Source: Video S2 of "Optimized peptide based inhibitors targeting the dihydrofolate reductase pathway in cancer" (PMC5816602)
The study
The authors design short peptides to fit the active site of human dihydrofolate reductase (DHFR), an enzyme of the folate pathway, and test them on the purified enzyme and on A549 human lung adenocarcinoma cells in culture.

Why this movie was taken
It is the treated half of a pair; Video S1 is the untreated control. A549 cells were seeded in a 96-well plate, left to attach overnight, then given 100 µg/ml of peptide 2 (Phe-Met-Tyr-Leu) together with 1 µg/ml propidium iodide, a dye that enters cells that have lost membrane integrity and so reports cell death. Single panel: greyscale transmitted-light image, with the propidium iodide signal overlaid in red. Incucyte ZOOM live-cell imager; field 1.40 x 1.00 mm, scale bar 300 µm. The supplement says one image per hour for 44 h, but the printed clock runs from day 0, 0:00 to day 2, 1:30, so the exact frame interval is unsure.

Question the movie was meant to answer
How do cell coverage, cell appearance and propidium iodide staining behave over time in the presence of the peptide?

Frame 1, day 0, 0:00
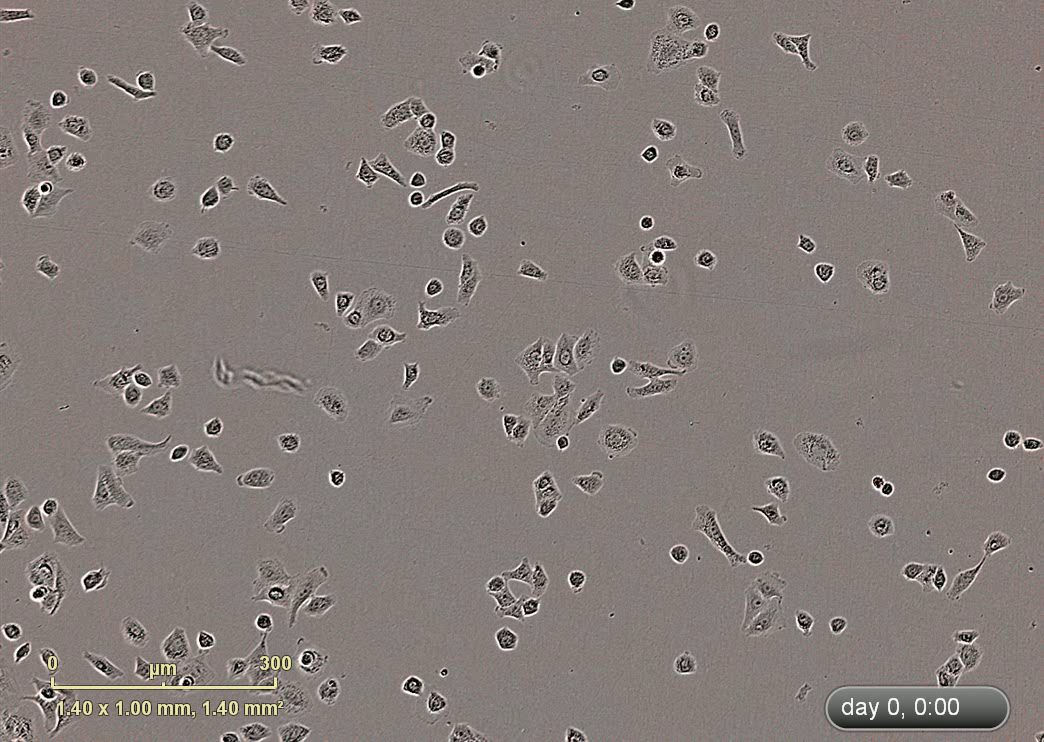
These A549 cells are lung adenocarcinoma cells that grow attached to plastic: they spread, crawl, round up to divide, and gradually merge into an epithelial sheet. Each division requires a new genome, and DHFR supports this by using NADPH to regenerate tetrahydrofolate, the one-carbon carrier for thymidylate and purine synthesis. With classical inhibitors such as methotrexate, cells stall in S phase and may later die, usually over a day or more as nucleotide pools run down. The experiment asks whether Phe-Met-Tyr-Leu does something similar in living cells. To do so it must enter them and survive peptidases, and coverage alone cannot prove that DHFR is the target. Propidium iodide adds a separate readout, binding nucleic acids only once the plasma membrane fails, so arrested but intact cells stay unstained.

At the start the culture is sparse, with single cells and small clusters separated by ample bare substrate, so space should not limit growth. Many cells are anchored and spread, some polygonal or elongated with thin margins. Others are compact and round; these are probably still spreading, preparing to divide or weakly attached, which one frame cannot distinguish. No cell shows clear propidium iodide staining, so membranes appear largely intact at this baseline.

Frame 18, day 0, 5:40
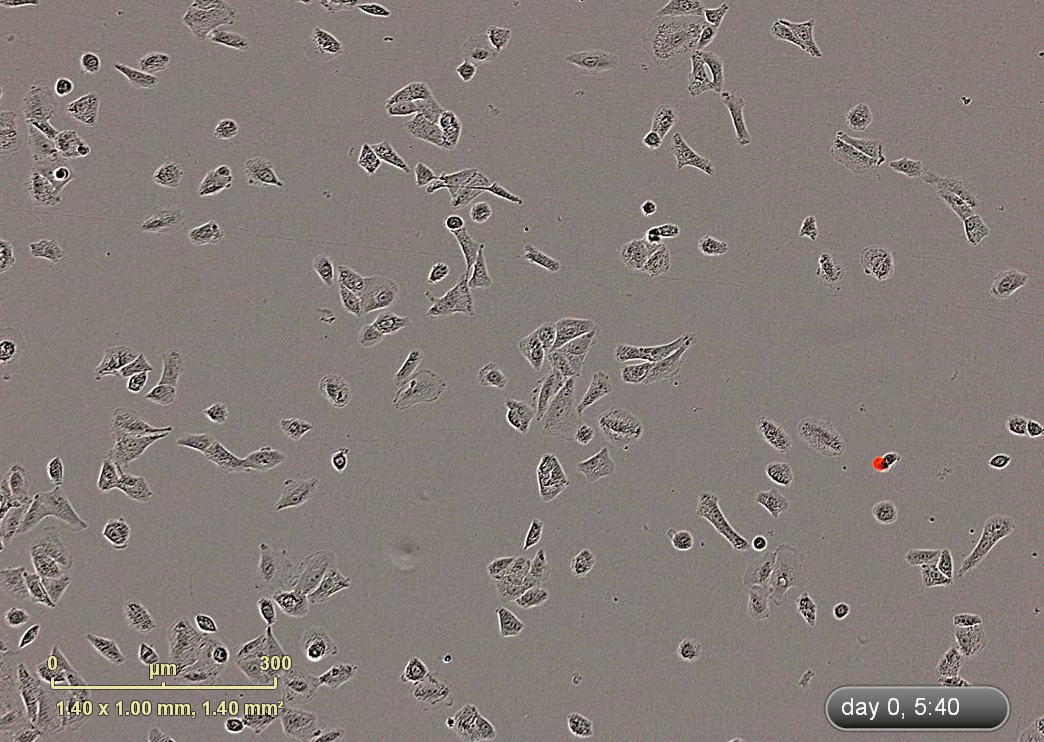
The A549 cells are still attaching, spreading and moving, with no sign of general toxicity in the first hours of peptide exposure. Several compact cells have flattened into polygons or spindles, so part of the round population at the start was probably still spreading, driven by integrin adhesion and actin-based protrusion. Migrating cells also meet and stay together: three neighbours near the left side extend and join into a chain, and elsewhere pairs and clusters tighten. Coverage gains about a tenth, at least in part from spreading, so it need not mean more cells.

One cell of a small round pair loses membrane integrity. It carries only faint propidium iodide in the first hour, has a bubbled outline at 1:00 to 1:20, and stains strongly from 1:40, while its partner stays unstained and begins to elongate. The faint stage suggests it was already dying when the movie began. The untreated companion culture also has several stained cells by this time, so a death this early is more likely damage from plating than nucleotide depletion, though a direct peptide effect on this cell cannot be excluded.

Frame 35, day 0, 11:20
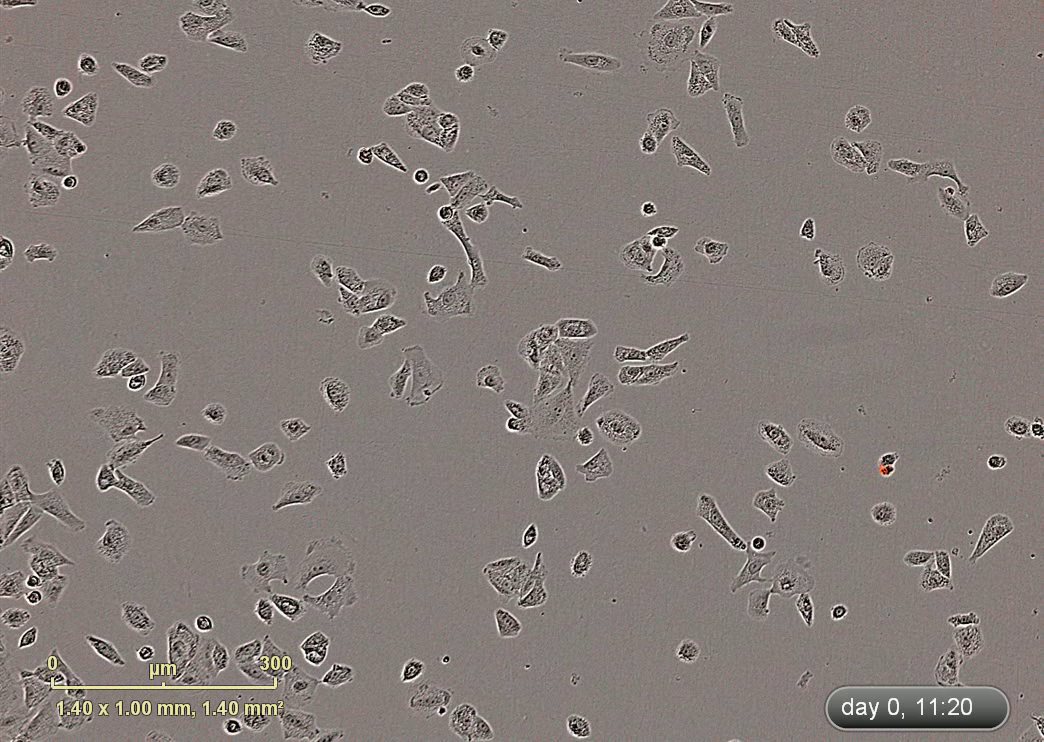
The A549 population is rearranging more than growing. Cells keep remodelling their adhesions and contacts, with only a small net gain in coverage. The chain near the left side has loosened, and two broad cells in the lower-left group have drawn apart, opening a gap between them. A few formerly angular cells have rounded up elsewhere, so contacts and spreading are reversible.

One cell near the lower-left edge divides. It is polygonal at 6:20, round at 7:00, stretched at 7:40 and two small bodies by 8:00, the order and speed of a normal mitosis. Its daughters are still small and round at 11:20, so they respread slowly. A cell already through S phase could divide despite DHFR inhibition, so this does not test the target. Several isolated cells have stayed round since 5:40, far longer than mitosis normally takes, and are more likely poorly spread. Sparse division hints at slow proliferation, which this culture alone cannot establish.

No further cell clearly takes up propidium iodide. The dead cell's signal shrinks and weakens by 11:20, probably as its nucleus condenses or breaks down, so fading need not mean recovery.

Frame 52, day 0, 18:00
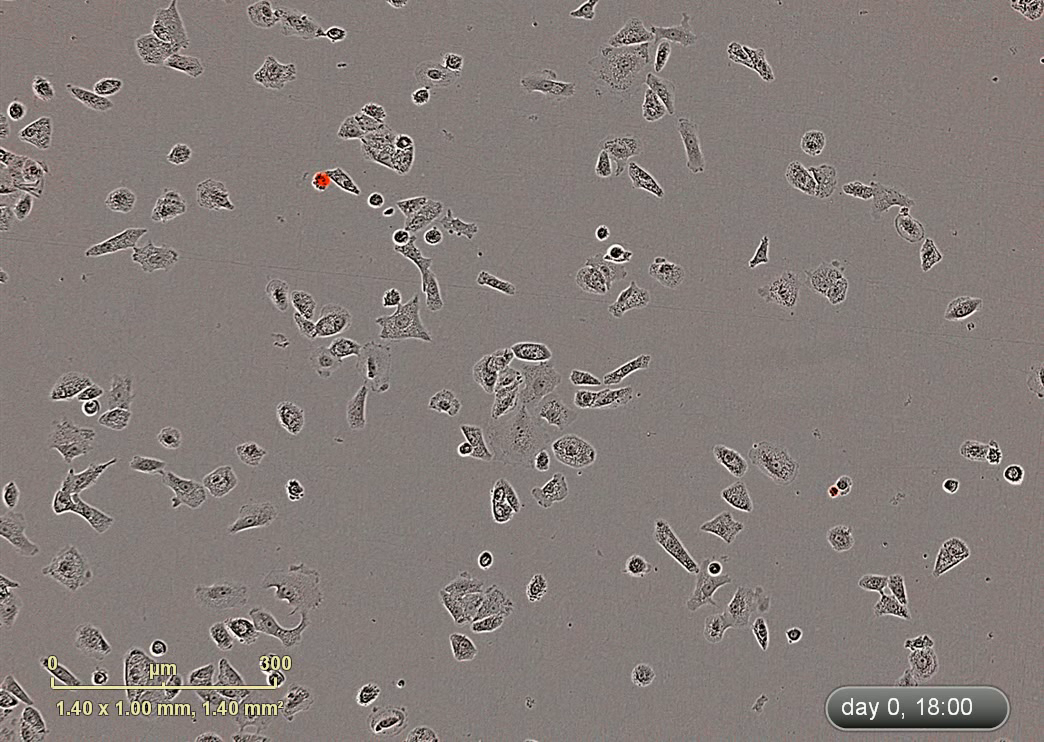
The A549 population remains mostly viable, but a second cell loses its membrane barrier. This compact cell, touching an elongated neighbour, is unstained at 11:20, carries weak propidium iodide from 12:00, and stays only weakly stained for about 4 h until the signal jumps at 16:00 and spills beside the body. A small leak followed by abrupt failure fits secondary necrosis after apoptosis, in which pore-forming gasdermin E can permeabilise the membrane (PMC8720079), although the dye cannot identify the pathway here. Its neighbour stays unstained. The first dead cell persists as a small stained remnant, and its partner remains intact. Two isolated deaths in 18 h do not establish a peptide effect, let alone DHFR inhibition.

Living cells keep cycling through protrusion and retraction. In the lower-left group, the upper broad cell shrinks by 13:20, then spreads again, while its neighbour stretches into a curved shape. Left of centre, a broad migrating cell draws its granular cytoplasm into a narrow dark body by 18:00, leaving a thin clear sheet around it that still moves. I see no unambiguous division. The field has shifted, moving left-edge cells out of view, so their disappearance is not cell loss.

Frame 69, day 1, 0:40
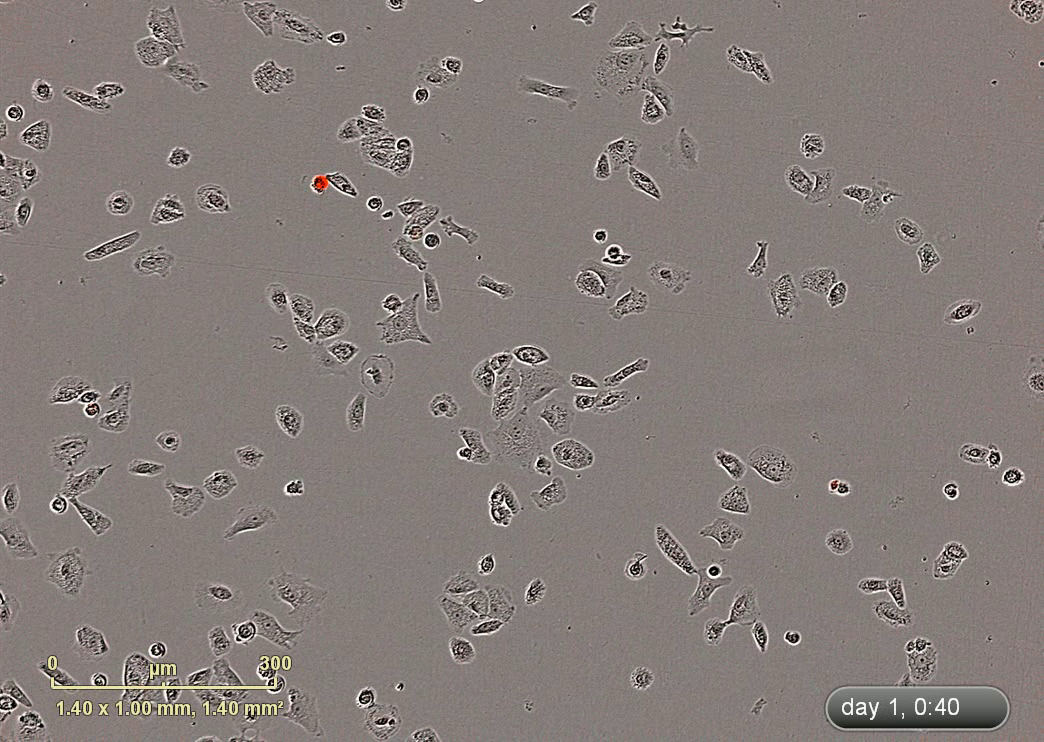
A third A549 cell has become permeable, although the culture as a whole stays viable and sparse after a day in peptide. This round cell in the upper-central chain erupts into many lobes at 20:00 to 20:40, looks round again by 21:30, and fills with strong propidium iodide at 23:00. The signal fades by 23:30 and is only faint at 0:40, unlike the second dead cell, which stays strongly stained. Blebbing about three hours before membrane failure fits apoptosis followed by secondary necrosis, though no marker here proves it. The quick fading suggests that its nucleic acid degrades or leaks away, so a death can pass through the stained state in about an hour.

Living cells still rebalance adhesion and contractility with no net gain in coverage. The curved lower-left cell pulls in its long extension, an elongated cell near the top broadens, and two neighbours in the chain lose their thin connection. The thin-sheeted cell left of centre keeps retracting its sheet on one side and rebuilding it. Near the right edge, a tapered outline resolves into two adjoining bodies without any rounding, more likely two overlapping cells separating than a mitosis. Sparse proliferation with occasional death fits slowed growth, but does not show DHFR inhibition.

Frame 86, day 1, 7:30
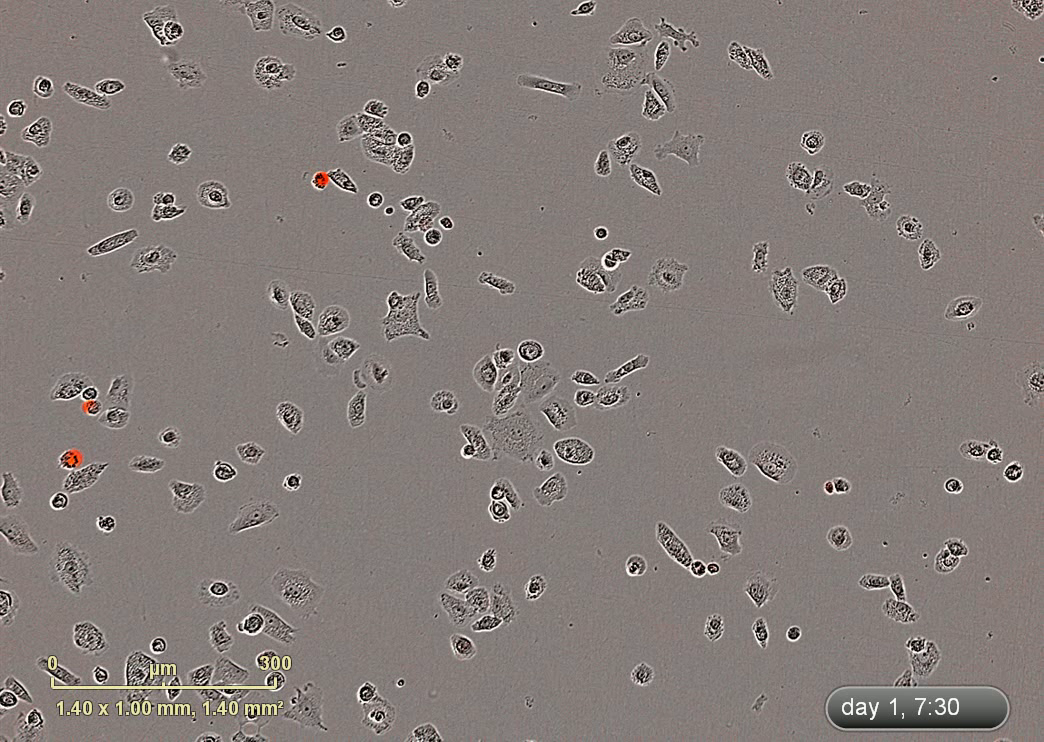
Deaths are now coming closer together, and the A549 cells show the order of events: rounding first, membrane failure later. In the lower-left group, the upper broad cell is still spread at 2:20, round by 2:40, weakly propidium iodide-positive by 4:00 and strongly stained by 4:40. It probably contracted its actomyosin cortex and released its adhesions before its membrane failed. A small round cell in the cluster just above goes from faint to clear staining by 3:00, more gradually. Near the bottom left, a round cell stains strongly at 2:00 with the signal bulging to one side, and has mostly faded by 3:00, so such a death is easy to miss.

The tapered cell below the lower-left group collapses into a lobed body by 2:00, yet remains unstained at 7:30. At the top left, and beside an elongated lower-right cell at 4:20, other cells break into lobes and then round up, also unstained. This resembles apoptosis with an intact membrane, so propidium iodide probably undercounts dying cells. A nearby polygonal cell rounds by 3:00 and stays round and unstained, which could be mitotic delay, detachment or early death.

Most cells remain attached and unstained, with no gain in coverage. Increasing death after a day fits a delayed toxic effect, but DHFR inhibition is not established.

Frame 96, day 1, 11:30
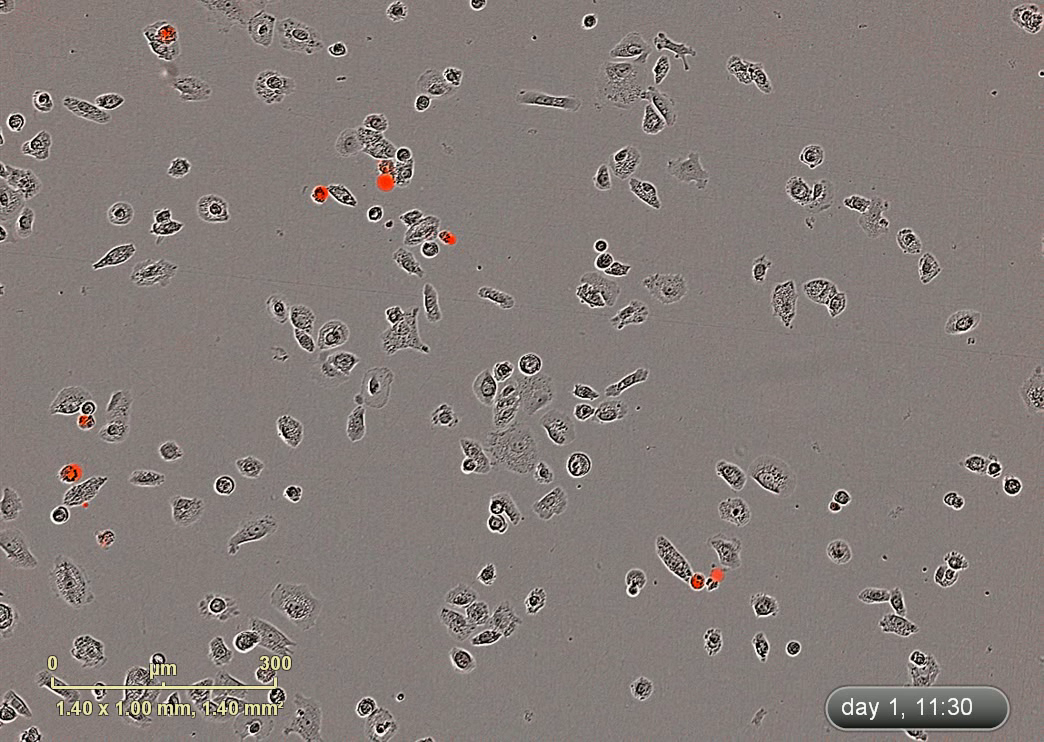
Cell death is now accelerating and spreading to new sites, with propidium iodide entering at least five more cells in 4 h. A cell near the top left, round since about 3:30, goes from faint staining at 8:20 to strong by 8:40, and the rounded body beside an elongated lower-right cell stains by 8:20, followed by a second signal there by 9:30. In the upper-central cluster the whole sequence is visible: a cell spread at 8:20 breaks into lobes at 9:00, is round by 10:00 and admits dye by 11:30. A small cell just below also stains by 11:30. Some signals sit beside cell outlines, so assignments there are uncertain.

The lobed cell that collapsed by 2:00 finally stains at 10:40 and weakens again by 11:30. Delays of about two and a half to over 8 h between blebbing and dye entry support apoptosis followed by secondary necrosis. The first dead cell's remnant is now at the limit of detection, so signal at one time undercounts total death.

Most cells survive: the thin-sheeted cell left of centre keeps casting out and withdrawing its sheet, while an oval central cell rounds, perhaps for mitosis. Two round cells become doublets, by division or blebbing. Coverage is no longer rising; delayed toxicity is plausible, its DHFR dependence untested.

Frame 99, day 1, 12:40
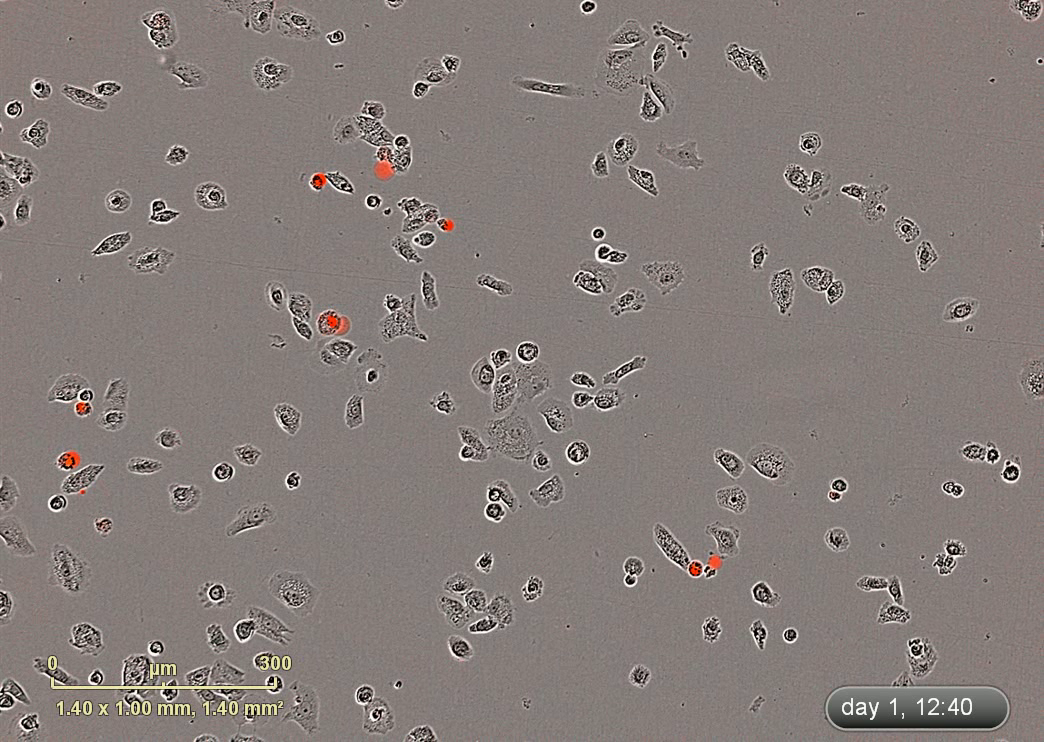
A549 cells are now dying by visibly different routes. Left of centre, one cell still broad at 12:00 contracts into a smooth-edged oval by 12:20 and admits propidium iodide by 12:40. Rounding and membrane failure within 40 minutes contrast with the lobed cell's delay of over 8 h, suggesting rapid necrosis or a fast late step in a death already under way.

Just below it, the thin-sheeted cell shows how reshaping can mimic death. Its sheet is a sharply outlined ring at 12:00 and 12:20, then at 12:40 the border breaks up and gathers into a lobe on one side. The dark central body, the nucleus with tightly gathered cytoplasm, has looked like this for many hours, so it is not a newly condensing nucleus. The cell still excludes the dye, and one-sided retraction of a thin lamella, which it has shown repeatedly, explains the change better than disintegration.

The lower member of a small round doublet right of centre again shows weak dye; it is the remnant of the first dead cell, hovering near detection, not a new death. The top-left cell's signal fades. Most cells remain attached and unstained, with no unambiguous division.

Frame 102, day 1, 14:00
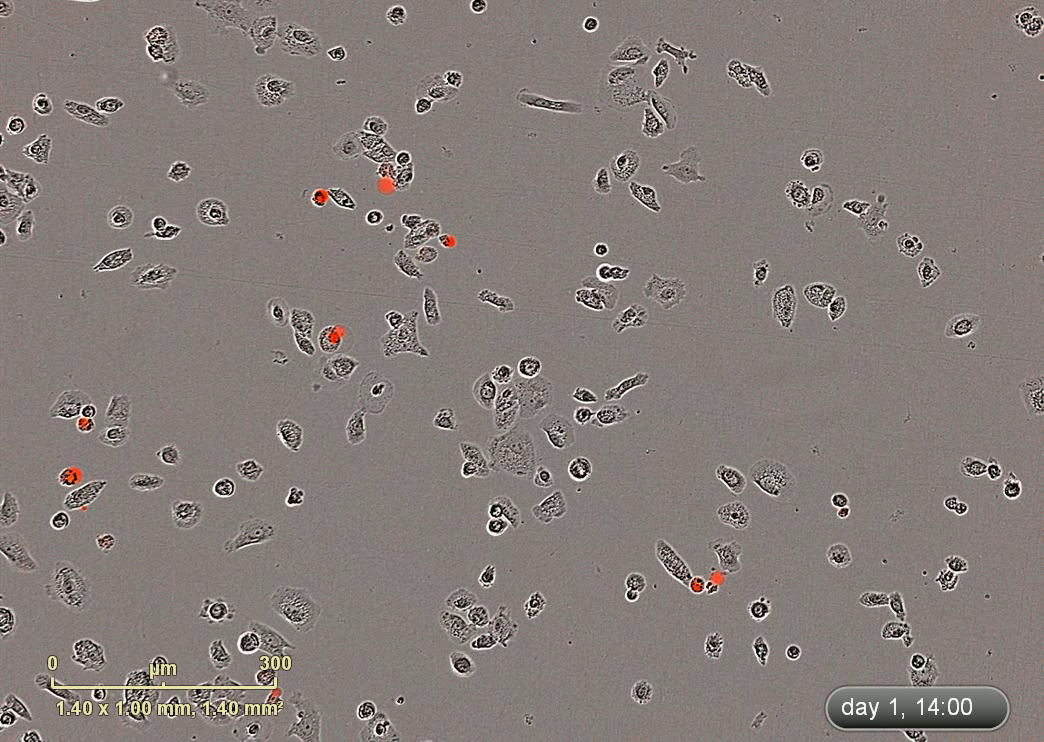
Dying A549 cells are now losing both membrane integrity and, in places, their cell boundary. Left of centre, the cell that rounded and failed by 12:40 carries a diffuse propidium iodide halo on one side at 13:00. By 13:30 the halo has faded to a thin, nearly empty ring, while strong signal stays in the cell body. That probably marks a plasma-membrane blister, with membrane torn from its cortex swelling as water enters, which favours necrotic lysis.

In the cluster below the upper-central chain, a round cell stains strongly at 13:00 but only weakly by 13:30. Its nucleic acid may be degrading or leaking out, so brief signals could be missed. Near the bottom left, a round cell beside an already dead one stains at 14:00.

The thin-sheeted cell regains a continuous, scalloped border by 13:00 and keeps it to 14:00, unstained. Recovery within 20 minutes confirms that the broken edge was a retraction and that the cell can still build a lamella. Most other cells stay attached and unstained, without a clear division or gain in coverage.

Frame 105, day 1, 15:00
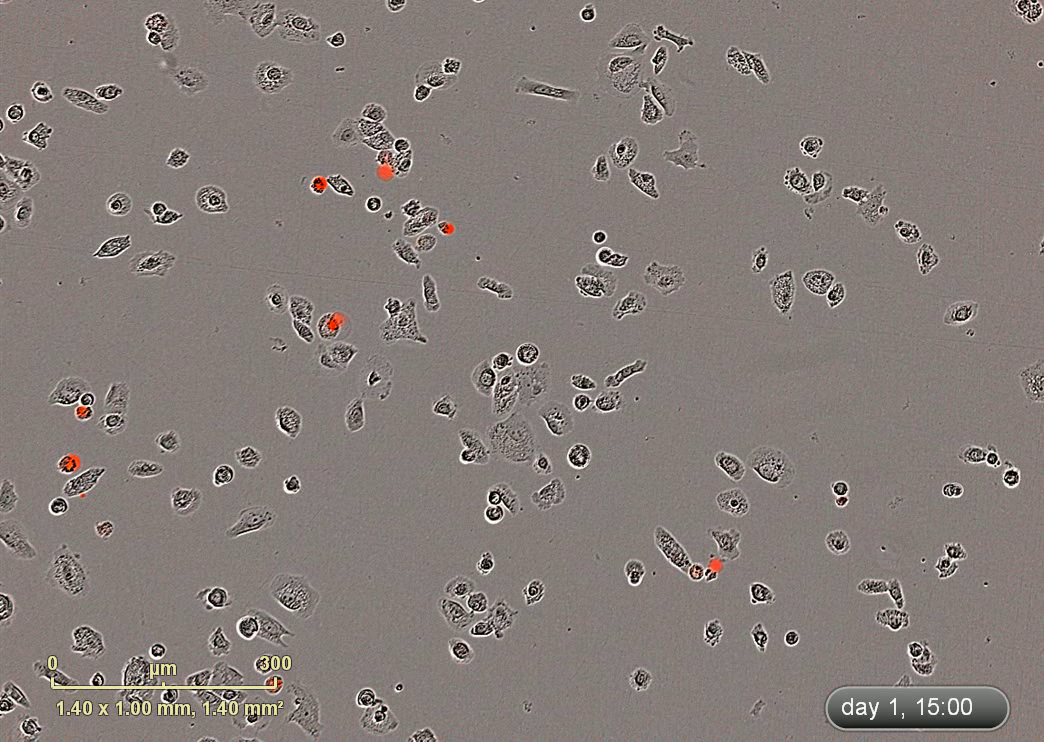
No further cell clearly loses its membrane barrier this hour, so the burst of deaths has paused at least briefly, though one quiet hour cannot show recovery. The A549 cells already permeable stay in place; left of centre, the lysed cell keeps its nearly empty ring, so its probable membrane blister is stable rather than still swelling. Beside the elongated lower-right cell, a round corpse goes from strong propidium iodide signal at 14:20 to weak by 14:40, while the adjacent signal persists. Its nucleic acid is probably degrading or leaking out, so dead cells can leave the stained count quickly.

The thin-sheeted cell loses its smooth outline again: continuous at 14:20, broken and folded at 14:40, then partly restored by 15:00, always unstained. That repeats its 12:40 behaviour and fits cycles of lamella retraction and re-extension, which would need working actin, better than irreversible breakdown, though a loosely held, failing edge remains possible. Coverage hardly changes, and no division is clear.

